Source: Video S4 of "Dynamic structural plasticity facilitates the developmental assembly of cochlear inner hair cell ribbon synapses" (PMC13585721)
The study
The authors film ribbon precursors, the small presynaptic scaffold particles of inner hair cells, in short-term organ of Corti cultures from early postnatal mice, and test how they behave in different parts of the cell and when calcium entry is blocked.

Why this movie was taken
It is a close-up example from an untreated culture (P7, 1 day in vitro according to the matching figure). Magenta is virally expressed RIBEYE carrying a fluorescent protein (ribbon precursors); cyan is PSD95-HaloTag labelled with a fluorescent ligand (postsynaptic density, PSD). Outlines are computer-rendered surfaces over the fluorescence; white lines are probably precursor tracks, though no legend explains them. Precursors within 500 nm of the PSD surface are counted as synaptic. Single 3D-rendered view from spinning-disk stacks; the printed clock runs from about 16.6 to 41.2 min. The frame interval is not stated for this clip (45-80 s in the methods). Mouse line and RIBEYE tag are not stated. Scale bar 1 µm.

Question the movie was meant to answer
Do ribbon precursors near a PSD change in number, size, shape or position over time, and how?

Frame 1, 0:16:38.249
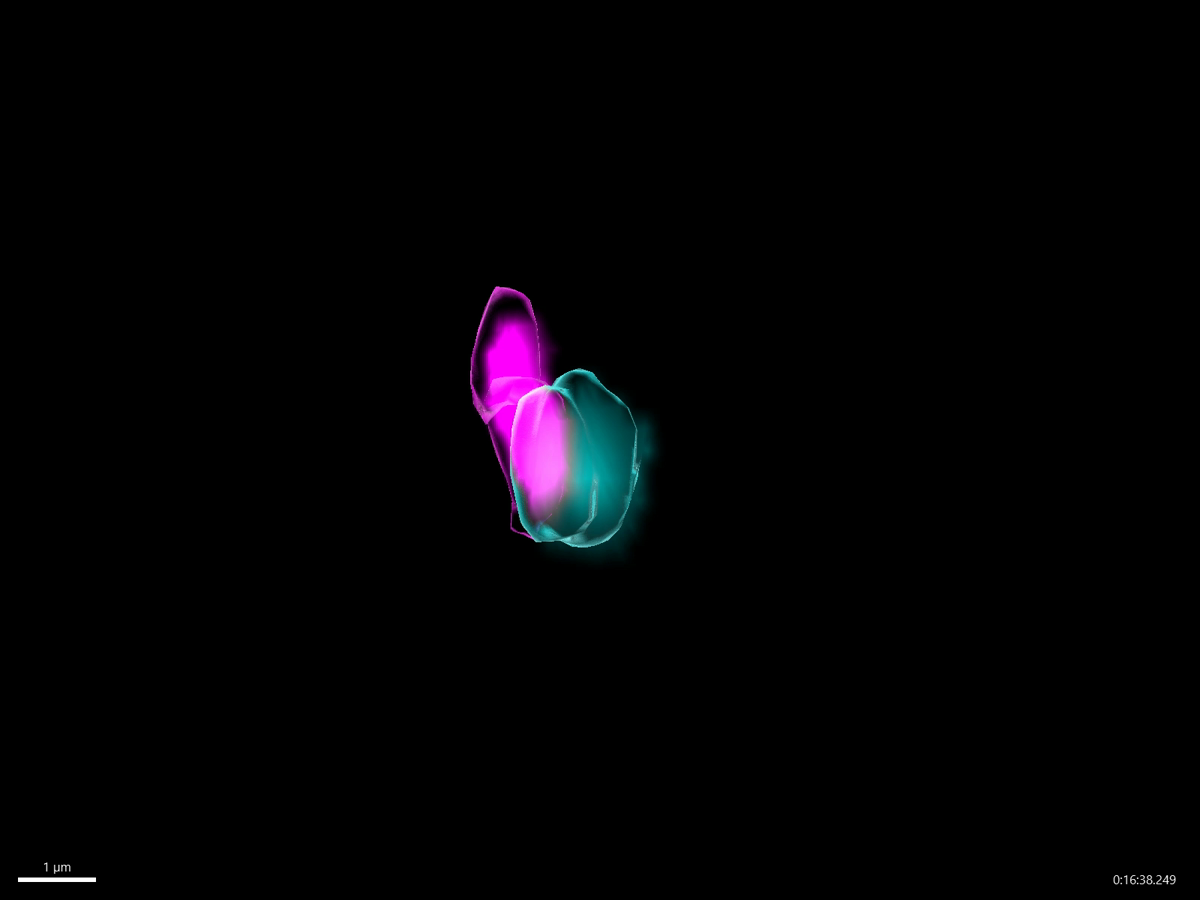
The scene is one forming contact between an inner hair cell and an afferent bouton of a spiral ganglion neuron. On the hair-cell side, RIBEYE self-assembles into the ribbon, which in mature cells holds synaptic vesicles near the calcium channels of the active zone and sustains rapid glutamate release. Across the cleft, PSD95 scaffolds the bouton's receptor-bearing density. From other work, hair cells at this age, before hearing begins, carry several small ribbon precursors per contact. Some travel along microtubules, and the set is later reduced to usually one large anchored ribbon, probably by fusion and by loss of extras. The movie asks whether precursors beside a PSD actually merge, split, move or reshape within minutes.

At the start, the contact appears to hold two RIBEYE precursors lying end to end: one overlaps the PSD95 density, and the other sits at its edge. Their bright signals run together without a gap, so they could be about to fuse, newly divided, one linked body or simply neighbours; one frame cannot tell. The PSD looks bilobed, which may be its folded shape or two close patches. Overlap in this single view does not prove contact in depth, and optical blur enlarges these micrometre-scale outlines, especially along their shared long direction, which is probably the optical axis.

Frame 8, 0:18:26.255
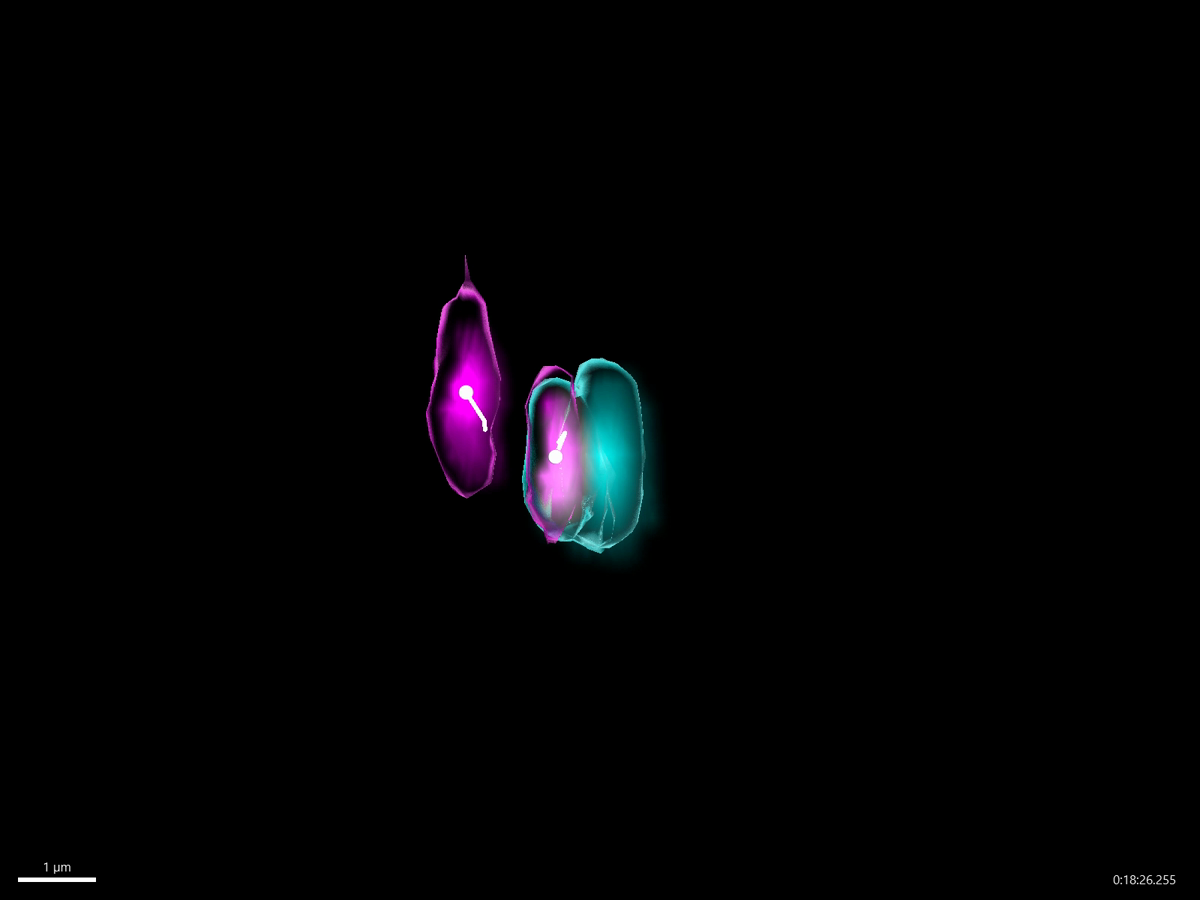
The two RIBEYE precursors move apart rather than fuse. Their continuous signal resolves between two successive stacks (stacks in this clip are about 46 s apart): bodies that lay end to end now lie side by side, about 1 µm between centres, with a thin point on the PSD-associated one facing its partner in that single stack. This could be fission of a linked body or the separation of two precursors that only overlapped in this view; the opening frame may have shown one linked body.

The outer precursor then barely moves over one interval, and in the next shifts about 0.4 µm away, while its partner moves about 0.3 µm in a roughly opposite direction and stays over the PSD95 density. Whole-tissue drift cannot explain their separation, which reaches 1.4 µm between centres. The partner is probably held by active-zone anchoring, while the outer one is freer. The outer one's average speed, roughly 9 nm/s, is far below fast kinesin runs but close to the slow mean of about 5 nm/s reported for microtubule-associated precursors in these cells (PMC11042220), so intermittent microtubule pulling or confined diffusion are both possible.

In projection it remains within 500 nm of the PSD edge, so it probably still counts as synaptic. The PSD stays in place and bilobed.

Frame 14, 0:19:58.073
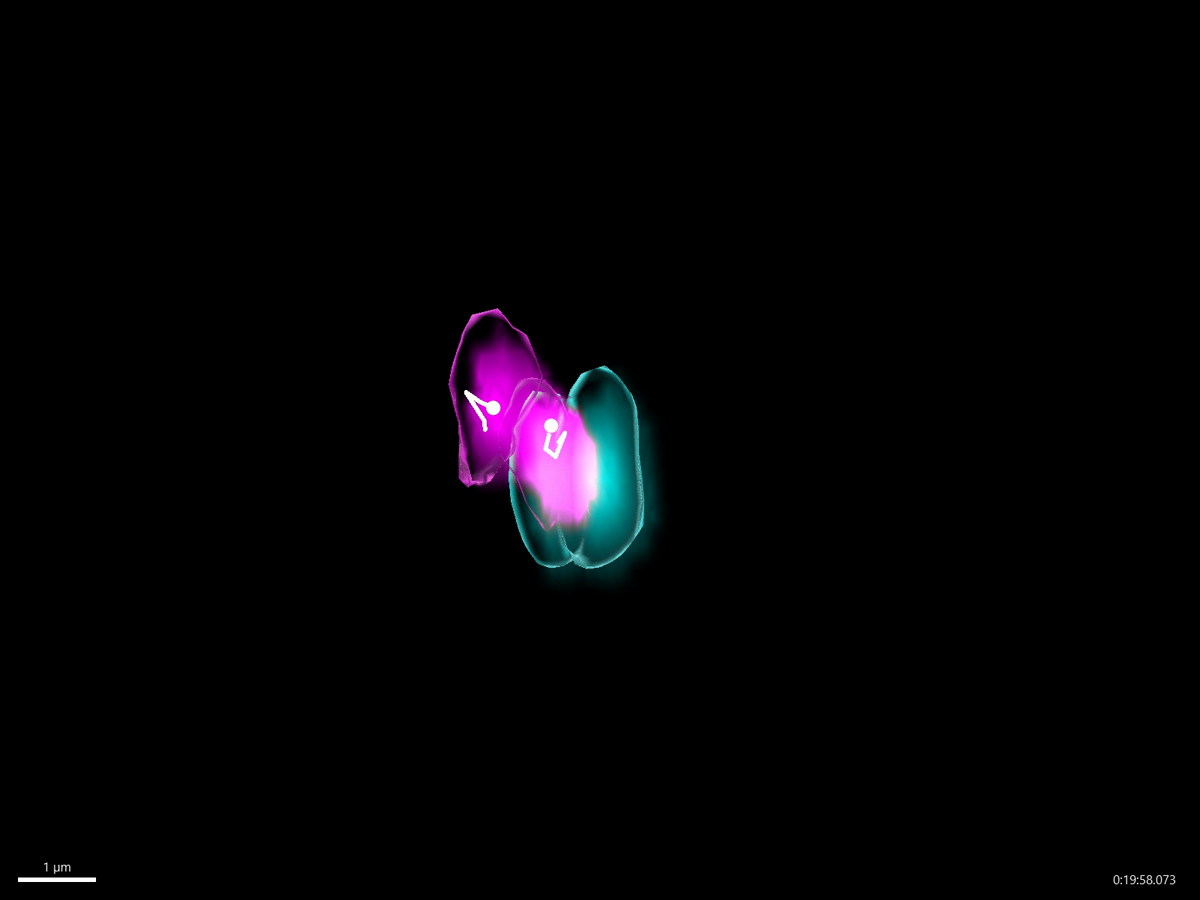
The two precursors reverse course and come back together. Their centres close from about 1.4 to 0.8 µm in roughly 90 s, over two successive steps of about 0.4 and 0.25 µm, until their RIBEYE surfaces touch or overlap again at the PSD edge. They still carry separate surfaces and tracks, so this is renewed contact rather than demonstrated fusion.

Both move about 0.4 µm, the outer one back toward the PSD and its partner along the PSD, while the PSD shifts little. The partner is therefore less firmly anchored than I suggested, though still confined to the PSD. Reversal at a few nanometres per second fits confined diffusion, a flexible tether or back-and-forth microtubule pulling, and makes the earlier separation weak evidence for lasting fission.

RIBEYE over the PSD looks brighter and broader and the outer precursor shorter. Material transfer is possible, but changed depth or overlap in the rendering could look the same. The PSD outline merges into one and redivides, so its bilobed form may reflect borderline segmentation.

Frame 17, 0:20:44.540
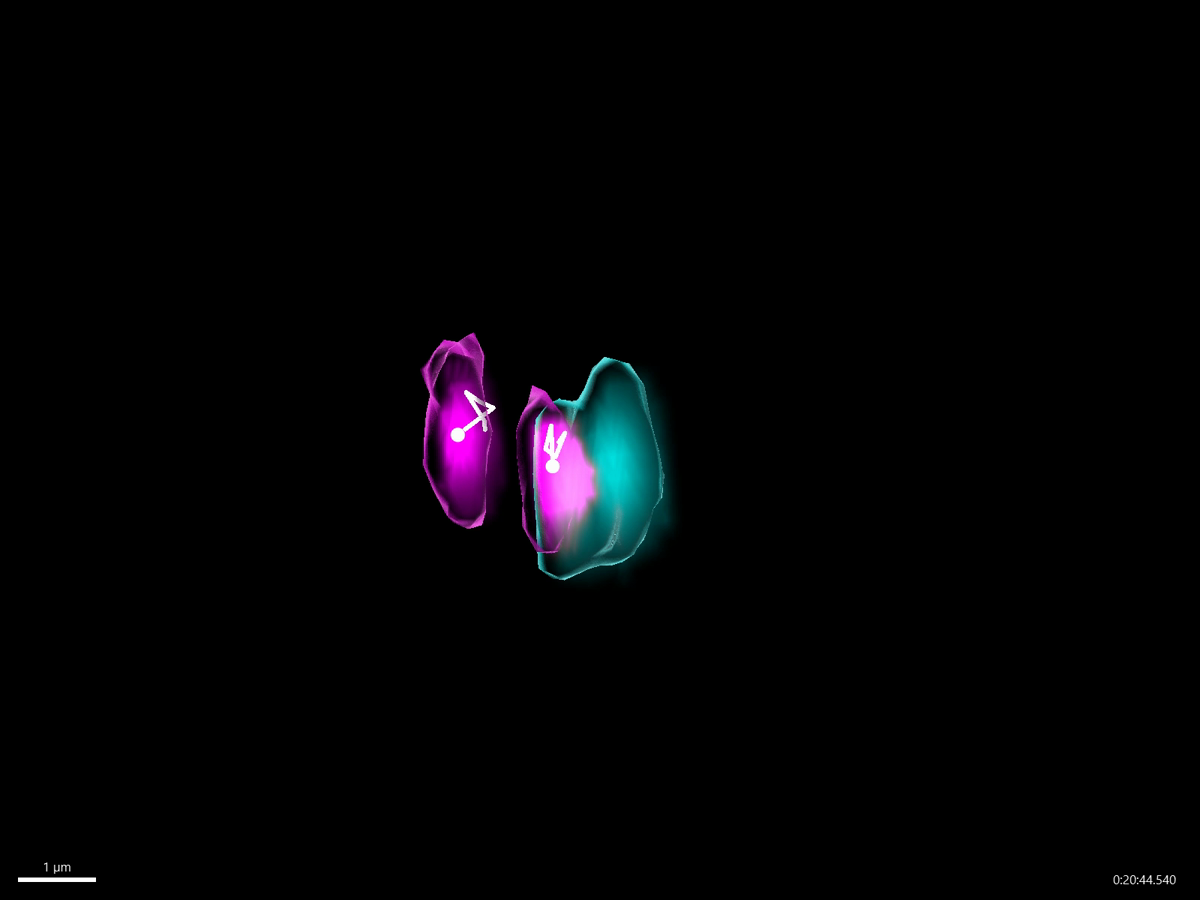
The precursors separate again, so the renewed contact did not lead to lasting fusion. Their centres part from about 0.8 to 1.3 µm in 46 s, and a clear gap opens between their RIBEYE surfaces. This supports repeated, reversible encounters, though brief exchange of RIBEYE during contact cannot be excluded.

Both precursors shift about half a micrometre and share one component of motion along the PSD; only the outer one also retreats. PSD95 patches several micrometres away shift less than 0.1 µm in the companion movie of this contact without rendered surfaces, so whole-stack drift is an unlikely source of the shared part. Movement of common presynaptic cytoskeleton is possible, while the retreat requires independent movement. The partner retraces its path over the PSD, as expected for a loosely tethered, confined particle. The outer one now lies roughly half a micrometre from the PSD edge, near the limit for counting as synaptic.

The partner's RIBEYE looks narrower and the outer core brighter, largely undoing the previous change, which weakens the case for one-way transfer. The PSD again renders as one body, supporting borderline segmentation rather than remodelling.

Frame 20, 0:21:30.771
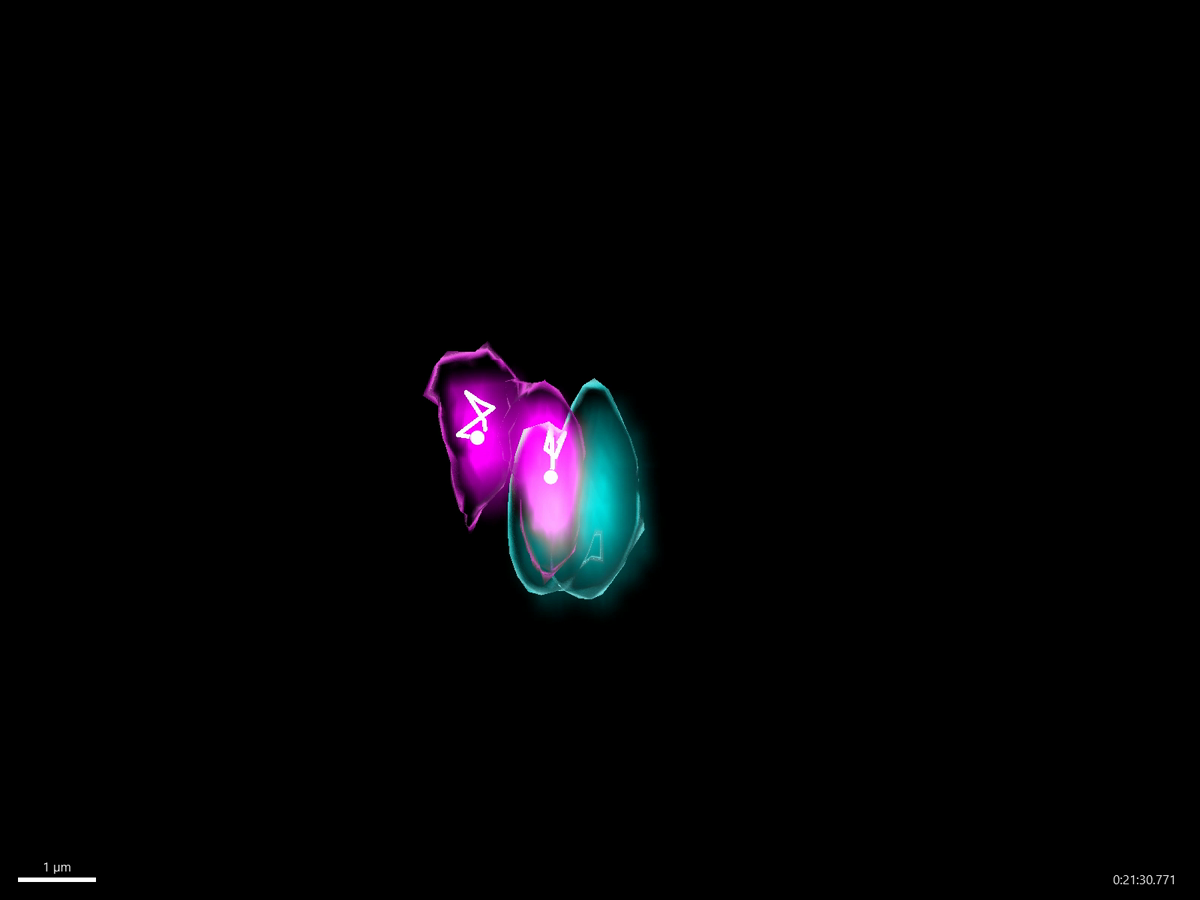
The two precursors meet again, the second re-encounter at this contact, so the last separation was also temporary. The outer precursor moves about a quarter of a micrometre back toward the PSD, and the RIBEYE surfaces touch or slightly overlap. Their centres close only from about 1.3 to 1.1 µm, less than in the previous encounter. Much of the renewed contact therefore comes from the outer precursor's broader outline, which may be deformation, rotation or a segmentation change. Separate bright cores and tracks argue against completed fusion.

The PSD95 density also shifts, by roughly 0.3 to 0.4 µm, partly toward the outer precursor and partly along its own long axis. PSD95 patches several micrometres away shift by about 0.15 to 0.4 µm in that same long-axis direction in the companion movie without surfaces, so this component is probably axial drift of the whole field rather than a movement of this bouton. The partner follows it only slightly and now sits more squarely over one PSD lobe. The outer precursor's approach lies across this axis and cannot be explained that way. The outer precursor is again well within synaptic range, partly because the PSD outline moved; its two-lobed outline returns, consistent with borderline segmentation.

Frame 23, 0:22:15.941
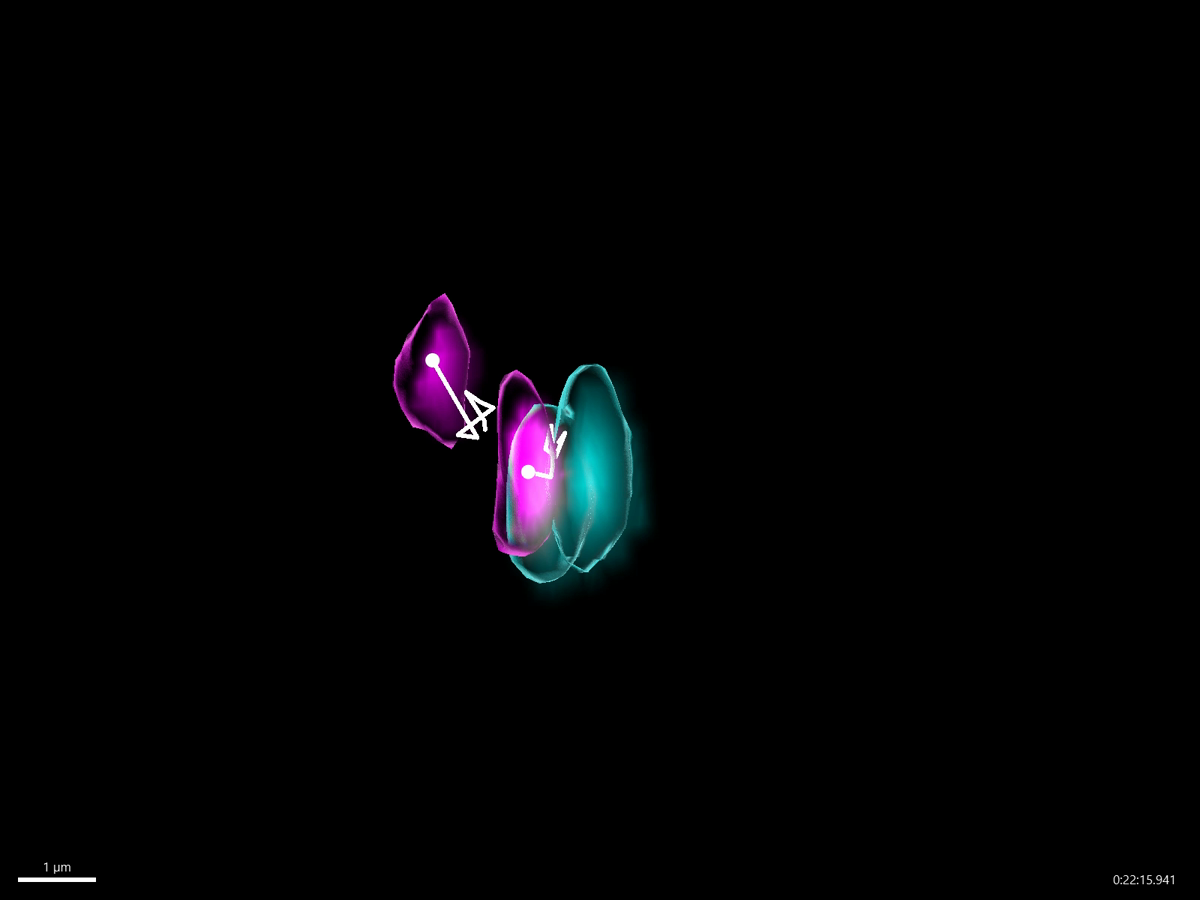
The outer precursor breaks away from the contact in its longest step so far, about 1.1 µm in 45 s, so this re-encounter also ended without stable fusion. Centre spacing grows from about 1.1 to 1.9 µm, and a clear gap opens. The partner moves only about 0.3 µm, toward the PSD lobe's outer margin, and stays over PSD95. PSD95 patches several micrometres away shift about 0.2 µm along the long axis in the companion movie without surfaces, so a small part of the outer step is field drift; about 0.95 µm remains.

The retreat is at least twice as large as any earlier step, which weakens my idea of a short, flexible tether. Microtubule-based pulling or release from local confinement is now more likely; the average of roughly 20 to 25 nm/s could hide a brief fast run, but one step cannot prove directed transport.

The outer precursor now lies about 0.7 µm from the PSD surface in projection, so it has probably left the synaptic class. Its RIBEYE looks dimmer and smaller, but the partner has not visibly grown, so transfer is unsupported; changed depth or segmentation remains possible.

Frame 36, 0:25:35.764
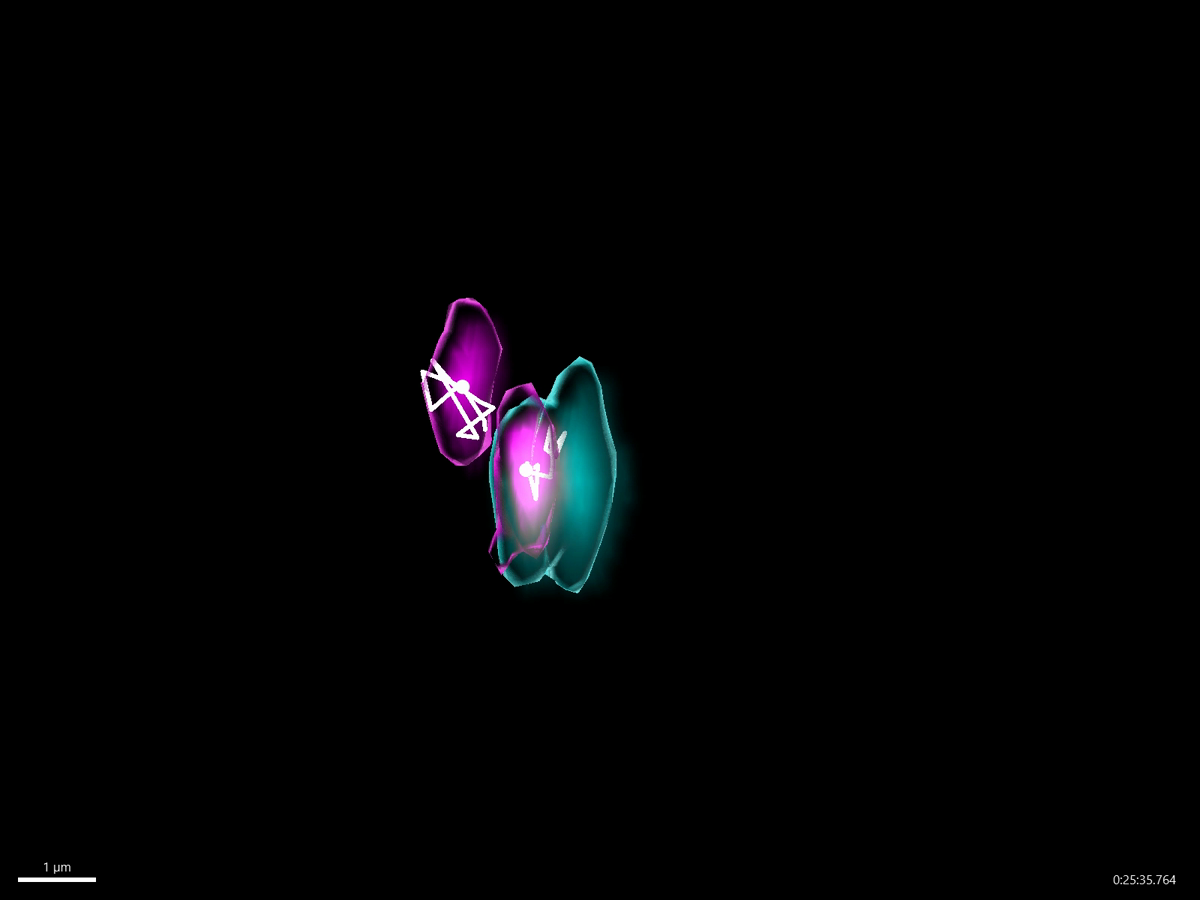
The long retreat was not an escape: the outer precursor has come back beside the PSD. Within about a minute it retraces some 0.45 µm. It then wanders out again before returning to almost touch its partner, so centre spacing runs from about 1.9 to 1.45, 1.8 and 1.35 µm. It is probably well within synaptic range again. This weakens my case for its release from confinement. A corral or loose tether about a micrometre wide, or microtubule pulling in alternating directions, fits better.

The partner ends almost where it began, still over PSD95, after a brief 0.4 µm excursion along the PSD and back. The outer precursor makes a similar swing. PSD95 patches several micrometres away also swing out and back, by about 0.1 to 0.3 µm, in the companion movie without surfaces, so field drift along the optical axis probably accounts for much of this shared part. The outer precursor's movements toward and away from the PSD lie across that axis and are its own.

The outer RIBEYE signal regains brightness and temporarily lengthens, so its earlier dimming was probably not lasting material loss. Both precursors persist, with no fusion or fission visible.

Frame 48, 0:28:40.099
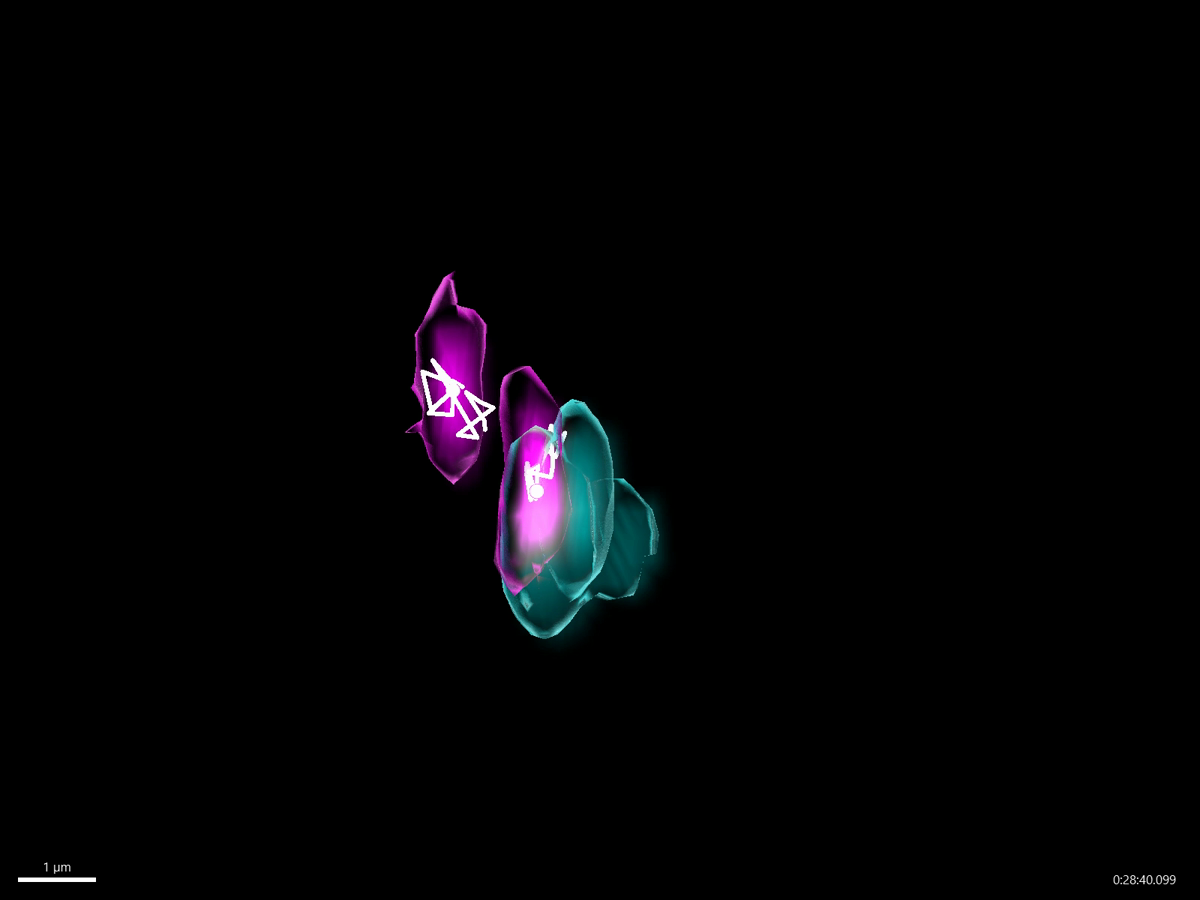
The outer precursor stays trapped beside the contact and makes another brief encounter with its partner without fusing. Centre spacing runs from about 1.4 to 1.5, then 1.2 µm near 27:09, where faint RIBEYE signal bridges the two bodies, and back to 1.7 µm. The bridge could be a thin link, exchanged material or blur, and it is gone by the next stack, within about a minute. The outer precursor loops through steps of about 0.15 to 0.4 µm and ends some 0.15 µm from where it started, which favours a corral or tether over directed transport.

The partner slides about 0.35 µm along the PSD and partly back. PSD95 patches several micrometres away shift by up to 0.2 µm in the same directions in the companion movie without surfaces, so drift explains part of this and coupling across the cleft is not needed. A third, dim PSD95 lobe joins the outline on the side away from the outer precursor and enlarges over the last 46 s. It is most likely a neighbouring density newly included in the outline rather than PSD95 spreading: the unmasked PSD95 signal shows a row of close neighbours there from the beginning. Both RIBEYE outlines lengthen together, so this is probably blur or rendering rather than growth.

